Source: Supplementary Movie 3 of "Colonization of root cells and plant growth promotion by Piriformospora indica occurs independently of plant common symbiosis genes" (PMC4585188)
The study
The authors ask whether the root-colonizing fungus Piriformospora indica depends on the plant common symbiosis genes, which are needed for arbuscular mycorrhiza. They compare wild-type and mutant Lotus japonicus and Arabidopsis thaliana, and use live imaging to judge the vitality of root cells.

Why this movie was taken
It is the fungus-free reference for movies of colonized roots. It shows a wild-type (Col-0) A. thaliana root that is not colonized by the fungus. The only colour, red, is FM4-64, a lipophilic dye that stains membranes (excited at 633 nm, detected at 650-690 nm, confocal microscope). There is a single panel. The time lapse covers 60 s in 18 frames, about 3.3 s each. No scale bar or clock is visible in the frames supplied, and the scale is not stated. The white arrowhead near the right edge was added by the authors to point out one place in the root.

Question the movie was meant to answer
In a root without the fungus, what does the FM4-64-stained material look like and how does it behave over a minute in different cells?

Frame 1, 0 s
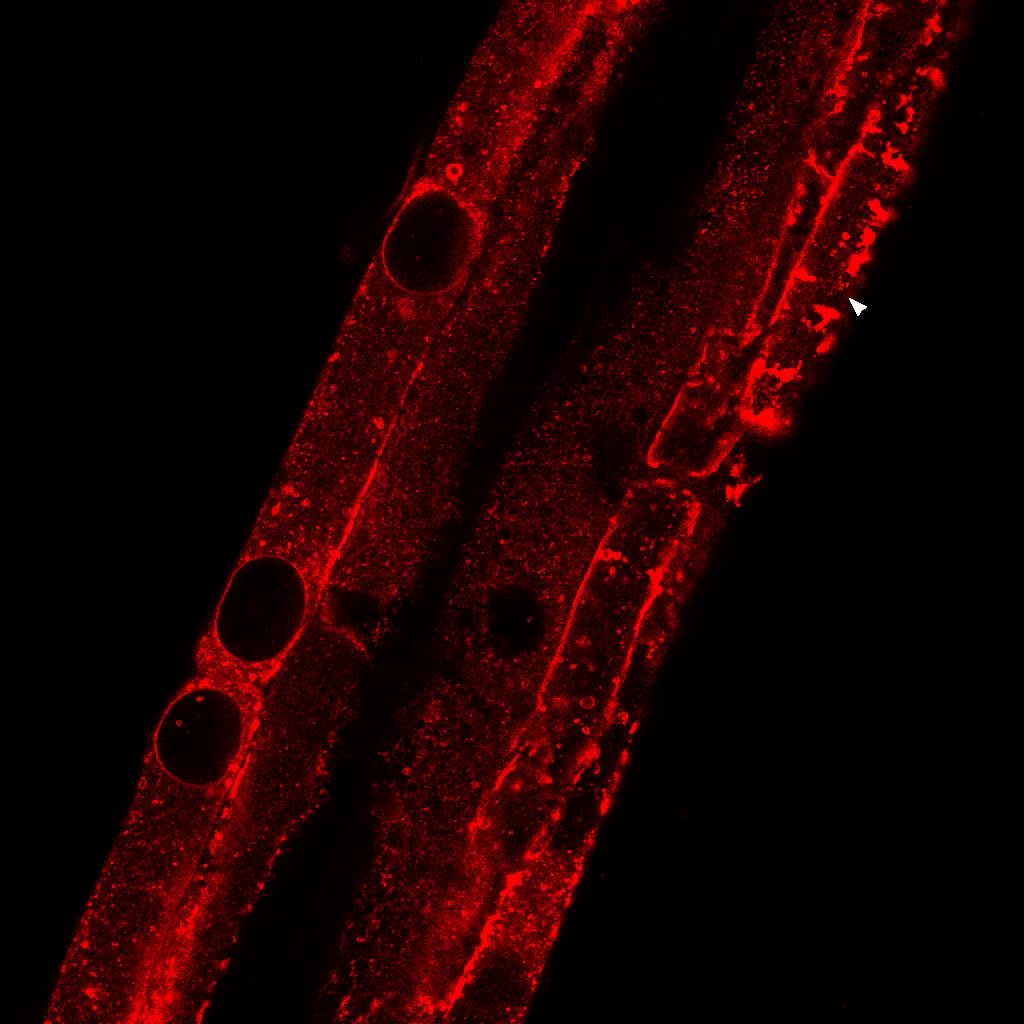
This is an uncolonized wild-type Arabidopsis root, with long, file-arranged cells that probably belong to the epidermis and layers just beneath. In mature root cells generally, a large vacuole presses a thin layer of cytoplasm against the wall, and myosin pulls organelles along actin through that layer. FM4-64 stains the plasma membrane, then endosomes and eventually the tonoplast (PMC6901504). Motion of these compartments can therefore report vitality, and this root sets the baseline for fungus-colonized ones.

At 0 s the cells differ. Along the left file and across the central surface, many fine puncta and a few small rings lie in a faintly stained layer, consistent with endosomes and small vacuolar compartments in peripheral cytoplasm. Three large ovals exclude dye but have thin membrane rims; they could be vacuolar compartments or root-hair bases cut across, with nuclei still possible.

Beside the arrowhead, an outer cell instead holds coarse, intensely stained clumps, suggesting collapsed membranes in a damaged or dying cell, or dye-binding surface debris. A third kind runs along the middle of the root: a strip with almost no stain, darker even than the ovals. Its cells may have lost their cytoplasm, or the section may pass through vacuoles or beyond the dye's reach.

One frame cannot show vitality; whether puncta travel while clumps stay put will be the test.

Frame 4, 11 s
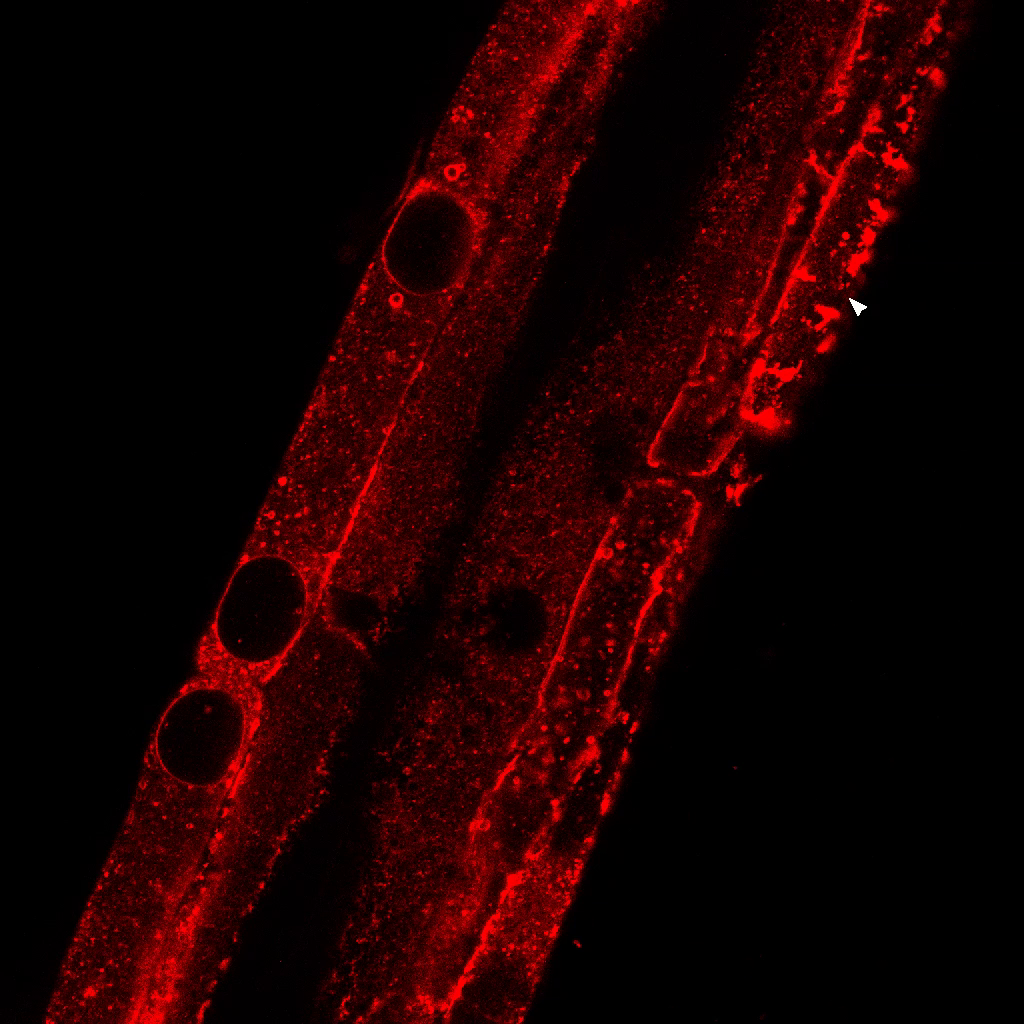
Living cytoplasm is rearranging its membrane compartments within seconds, while the clumps beside the arrowhead are not moving. In the left file, an irregular cluster near the cell border is a single compact body by 4 s, and a similar body lies against that border at 7 and 11 s; groups of puncta along the outer edge regroup in every frame. A ring sharpens just below the uppermost oval by 4 s and stays. A smaller one farther along is blurred at first, a crisp ring at 7 s and blurred again at 11 s, so compartments also move up and down through the optical plane. These are probably endosomes and small vacuolar compartments carried by actin-myosin streaming; 3.3 s sampling is too coarse to follow most individually or separate transport from local jiggling. Some dwell: the ring above that oval stays near its place.

The elongated right-hand cell, in the next file inward below the clumped cell, also reshuffles its puncta, so mobility is not confined to the left file. The clumps keep the same fragments in the same places, supporting dead or collapsed contents, or surface deposits, over active cytoplasm.

The ovals hold shape, but specks inside the lowest one shift, favouring a fluid vacuolar lumen or hair interior over a nucleus.

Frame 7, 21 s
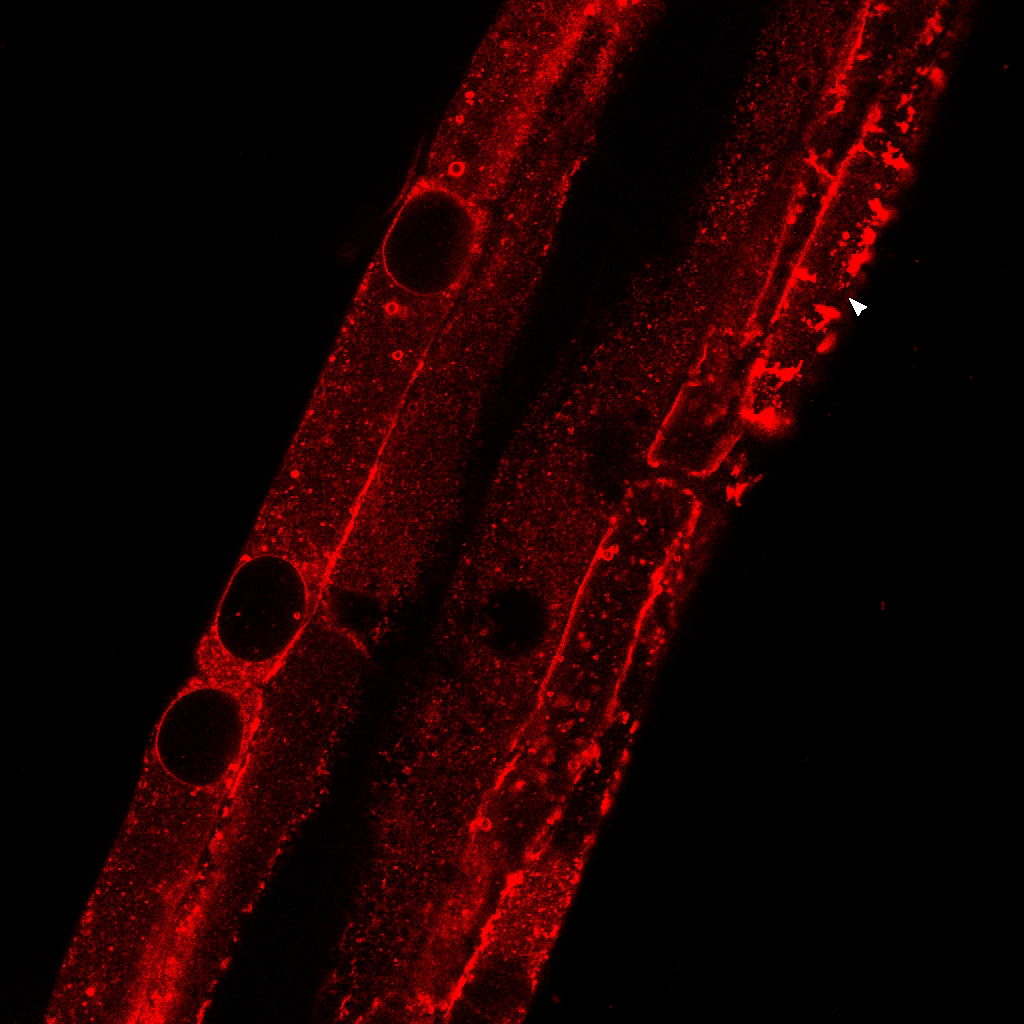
Living cells here keep some membrane compartments parked while others move past, so their motion is intermittent rather than a uniform flow. In the left file, the small compartment below the ring under the uppermost oval is back in focus as a hollow ring by 14 s, near where it was crisp at 7 s, and it stays nearly in place through 21 s. The ring nearer the oval shifts by about half its width between 18 and 21 s without leaving. Meanwhile the puncta cluster above that oval breaks up and the surrounding fine puncta regroup.

In the elongated right-hand cell, a ring stays fixed against the inner border while a smaller body beside it swings around its flank. A larger ring farther along comes into focus at 18 s and dims at 21 s. Tethering, or pauses between myosin-driven runs on actin, could explain this mix; in Nicotiana benthamiana cells too, a large fraction of organelles is nearly immotile during streaming (PMC4591342). The rings are larger than the puncta and are probably small vacuoles.

Specks also shift inside the middle oval while its rim holds, extending the case for a fluid lumen. The arrowheaded cell's clumps keep their shape and position, still fitting dead contents or surface deposits.

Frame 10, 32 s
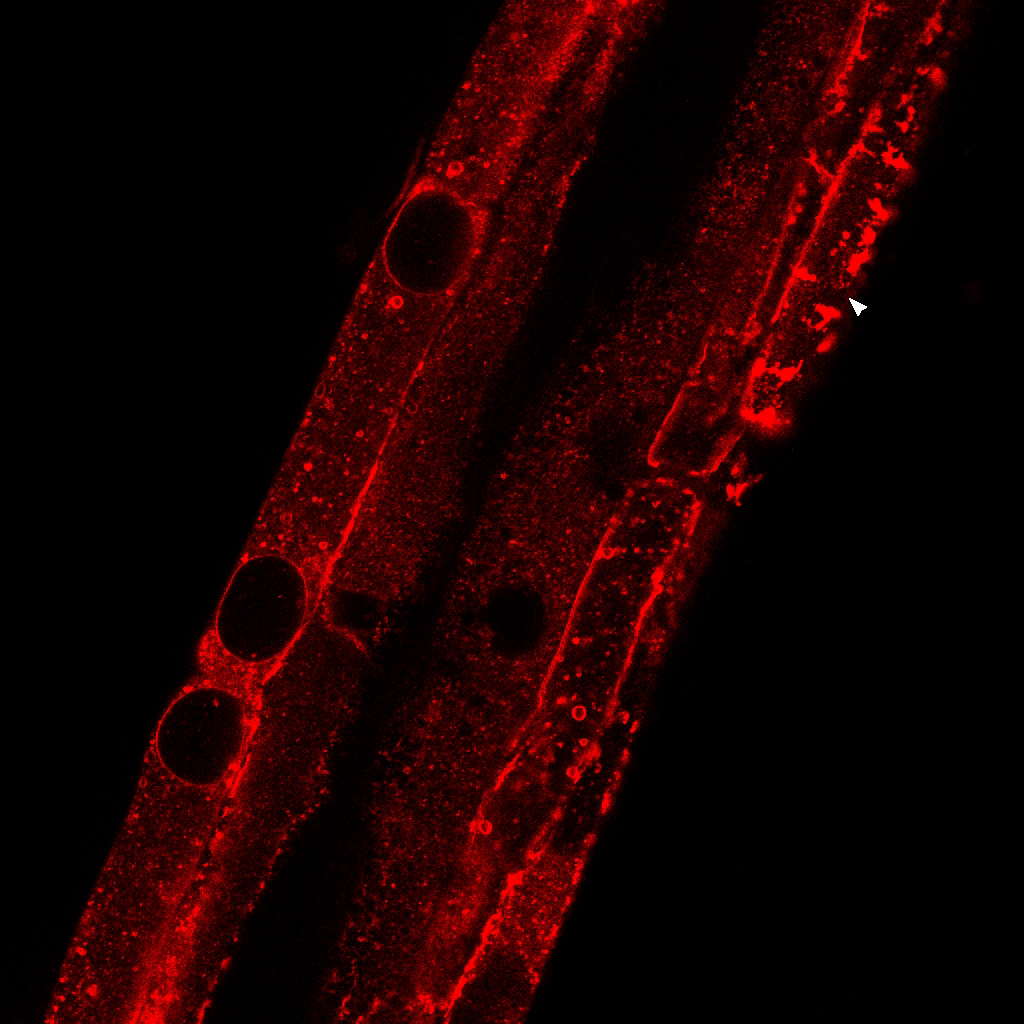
Living cells lose some parked membrane compartments from view while holding others, so parking looks temporary and set for each compartment separately. In the left file, the lower of the two rings beneath the uppermost oval dims by 25 s and is gone by 28 s, about 20 s after it was first crisp. It had blurred and sharpened before in nearly the same place, so it probably left the optical plane, although fusion with a larger vacuole cannot be excluded. Its neighbour shifts by about half its width between 21 and 25 s, then settles. In the elongated right-hand cell, the large ring that dimmed at 21 s is crisp again by 25 s, slightly displaced, and stays nearly in place through 32 s while smaller puncta rearrange around it. A second ring becomes distinct below it at 32 s. Myosin-driven runs interrupted by tethering would fit this stop-and-go behaviour, but actin is not labelled here.

The small body inside the middle oval blurs by 25 s, and a bright speck appears inside the lowest by 28 s, further support for fluid interiors. The arrowheaded cell's clumps remain fixed, now for 32 s, strengthening the contrast with the active elongated cell.

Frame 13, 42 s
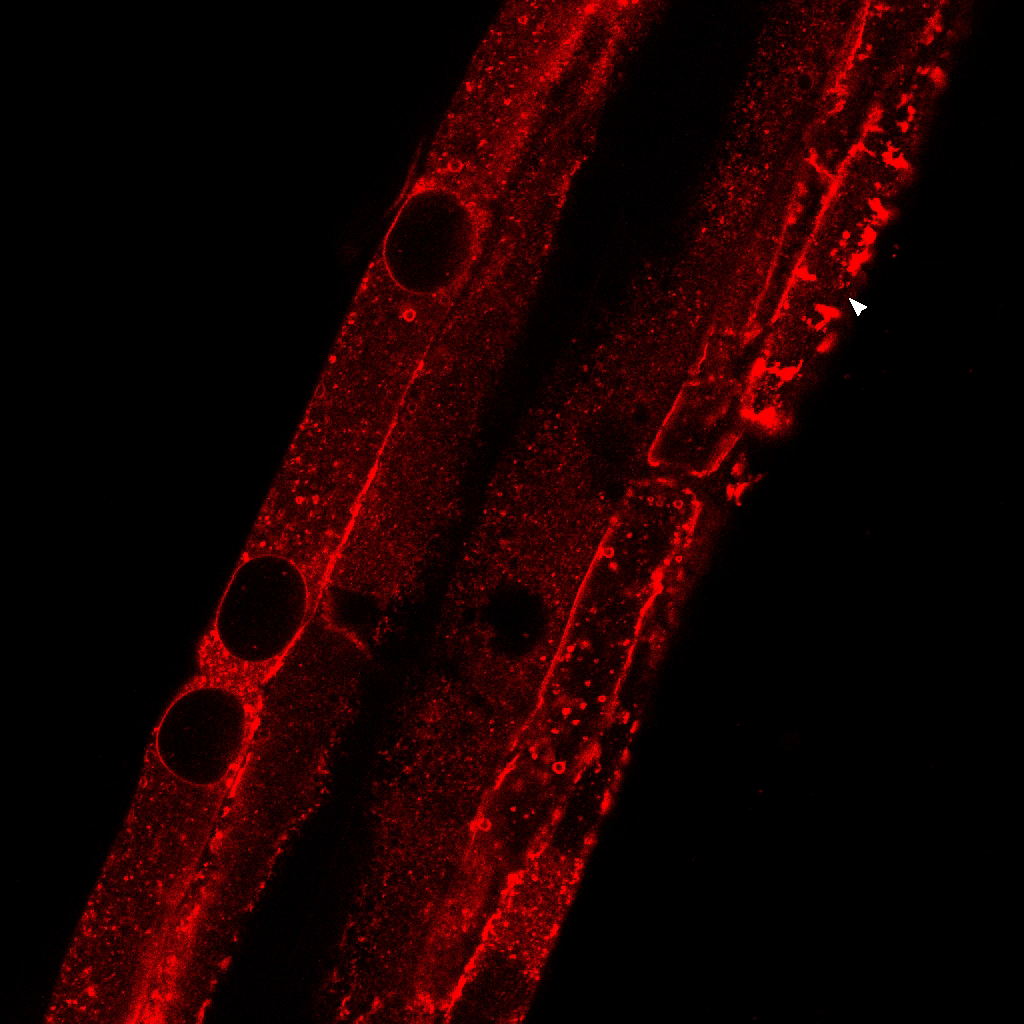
Living cells have now set one of their dwelling compartments moving, which shows directly that a parked compartment can travel. The ring beneath the uppermost oval had only shifted by half its width or so at a time and returned; between 32 and 39 s it moves inward from the outer wall and along the cell, about one and a half ring-widths in two steps, then stops again by 42 s. It stays sharp and similar in size, so it is probably a small vacuole moving within the focal plane. Release from a tether followed by a short myosin-driven run would fit, although passive drag by surrounding streaming remains possible. The ring above that oval instead drops out of focus at 35 and 39 s, and one of the same size is back in its place by 42 s.

In the elongated right-hand cell, the large ring is still there at 35 s but gone by 39 s. A second ring below it shifts toward the inner border, then slows. The rings against that border barely move, although the small body beside one of them slides away along the border. Cargoes in one cytoplasm are therefore moving independently, which argues against whole-root drift.

The arrowheaded cell's clumps remain fixed through 42 s, still fitting dead contents or surface deposits.

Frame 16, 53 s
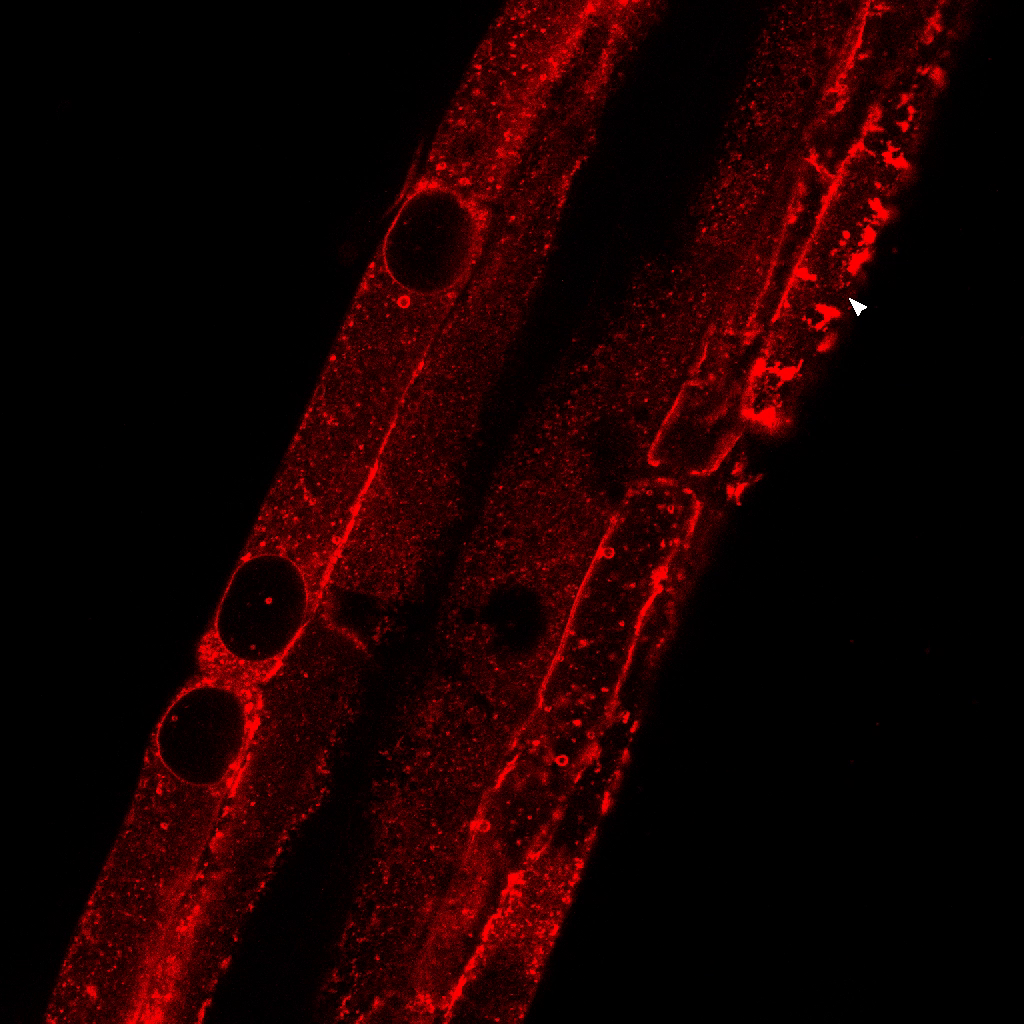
Living cells are still redirecting membrane compartments one at a time, and the clearest mover now lies inside the middle oval. A small body appears near its inner side at 46 s, looks ring-like at 49 s, then sits closer to the centre as a bright spot at 53 s. It is probably one membrane-bound body drifting through vacuolar sap by diffusion or flow, since the rim holds its shape, though separate bodies crossing the optical plane remain possible.

The ring beneath the uppermost oval moves toward that oval from 42 to 49 s, then slows. Its stop at 42 s was therefore only a brief pause before a turn, as expected if its transport or the surrounding streaming changes direction. A wavy thread in the left file at 53 s could be a vacuolar tubule or aligned vesicles.

In the elongated right-hand cell, puncta disperse around rings that barely move. The arrowheaded cell's clumps remain fixed through 53 s.

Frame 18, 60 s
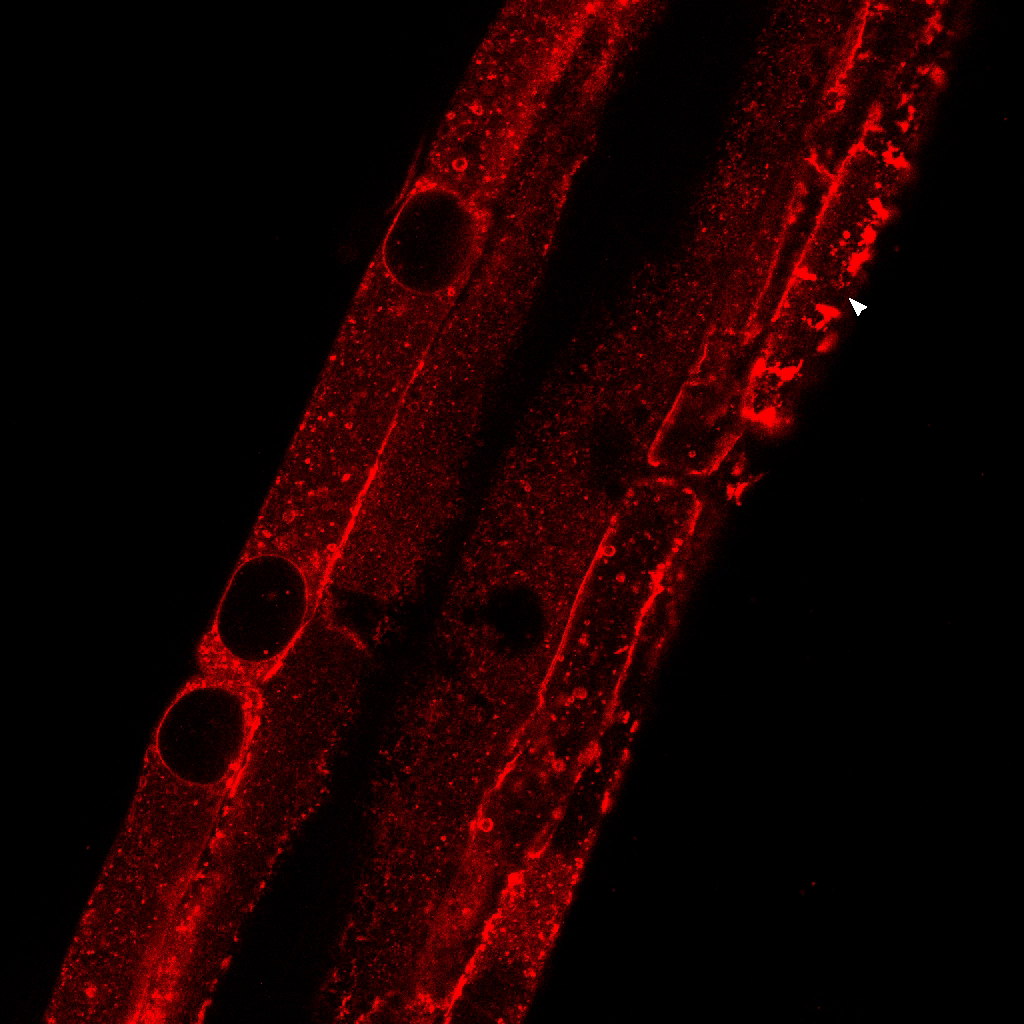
Living cells keep exchanging membrane compartments between focal planes to the end of the minute, while a few stay parked throughout. The ring beneath the uppermost oval dims and blurs in place at 56 s and is only a faint haze by 60 s, so it probably left the optical plane. The ring above that oval does the reverse: lost at 53 s and faint at 56 s, it is crisp at 60 s close to where it began. In the left file, the wavy thread is absent by 56 s, when discrete rounded bodies occupy that area; this suits a transient row of vesicles or a tubule that moved or fragmented. The central body in the middle oval becomes a dim blur near its place, as expected if it sinks out of focus in fluid sap.

The elongated right-hand cell reshuffles puncta around its border rings, two of which have stayed parked for the whole minute, as has one in the left file just beyond the lowest oval. Parking alone therefore does not mark a dead cell.

The arrowheaded cell's clumps stayed fixed for all 60 s; the authors' legend calls this cell likely dying. The central strip stayed dark, without the moving specks seen in the ovals; the legend reads its cells as devoid of cytoplasm and probably dead. If so, non-viable cells occur here without the fungus, an important caution for comparison with colonized roots.

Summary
Living root cells carry FM4-64-stained compartments through peripheral cytoplasm, probably by intermittent myosin transport on actin, though neither is labelled. The rings are probably small vacuoles and the puncta probably endosomes. From 0 to 11 s, puncta regrouped between frames in the left file and the elongated right-hand cell. Rings then behaved individually. In the left file, one was crisp at 7 s, blurred at 11 s, crisp again at 14 s and gone by 28 s. Its neighbour made small shifts until 32 s, moved about one and a half ring-widths by 39 s, paused at 42 s, moved toward the uppermost oval by 49 s and had blurred to a faint haze by 60 s. In the right-hand cell, a large ring was in focus at 18 s and from 25 to 35 s and gone by 39 s, while two rings at the inner border stayed from 0 to 60 s. Bodies also changed position inside the ovals, whose rims held shape. Throughout, clumps in the arrowheaded cell kept their shape and position, and a central strip stayed almost unstained, so compartment traffic differed between cells while the root itself stayed in place.

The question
The root shows three kinds of cell. In active cells, FM4-64 marks continuous cell borders, fine puncta and hollow rings; puncta rearrange within 3.3 s, while rings park, move or leave focus separately (0–11 s, 32–49 s, 56–60 s). In the arrowheaded cell it marks coarse, intense clumps that stay fixed in every frame, clearest when 0 s is compared with 60 s. Cells along the middle of the root are nearly unstained, about a twentieth as bright as the active cells beside them, and show no moving specks. The movie therefore answers clearly what the stained material looks like and that its mobility differs between cells. It answers only partly what this means for vitality. The authors' legend calls the clumped cell likely dying and the unstained cells probably dead. Movement supports living cytoplasm, but immobility alone does not prove death: surface deposits could explain the clumps, and a section through vacuoles or poor dye access could explain the dark strip. Compartment identities and speeds are unresolved without markers, scale or faster sampling.

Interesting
1. Two rings at the inner border of the elongated right-hand cell stay parked for the whole minute while puncta rearrange nearby, and a small body beside one of them circles it and leaves. This could mean selective tethering to cortical actin or ER contacts. I am confident of the dwelling, unsure of the cause. Image tonoplast, actin and ER markers together, then apply latrunculin B.

2. Membrane-bound bodies seem to move inside the middle and lowest ovals, notably at 46–53 s. They could be intravacuolar or autophagic bodies if the ovals are vacuoles, since FM4-64-labelled vesicles derived from the tonoplast form by microautophagy in sugar-starved Arabidopsis roots (PMC6901504), or cytoplasmic cargo if the ovals are hair bases. Confidence is moderate for motion, low for identity. Fast z-stacks with tonoplast and ATG8 markers, plus *atg* mutants, would test this.

3. The clumped cell lies near active cells without any visible spread of clumping during the minute, although the cell directly inward of it is also quiet. It could be a locally dying cell, from normal turnover or handling damage, and the unstained central cells could be a later, emptied state. Confidence is moderate for the first, low for the link. Propidium iodide with fluorescein diacetate, in z-stacks across gently mounted roots, would separate death from deposits, vacuole sections and poor staining.

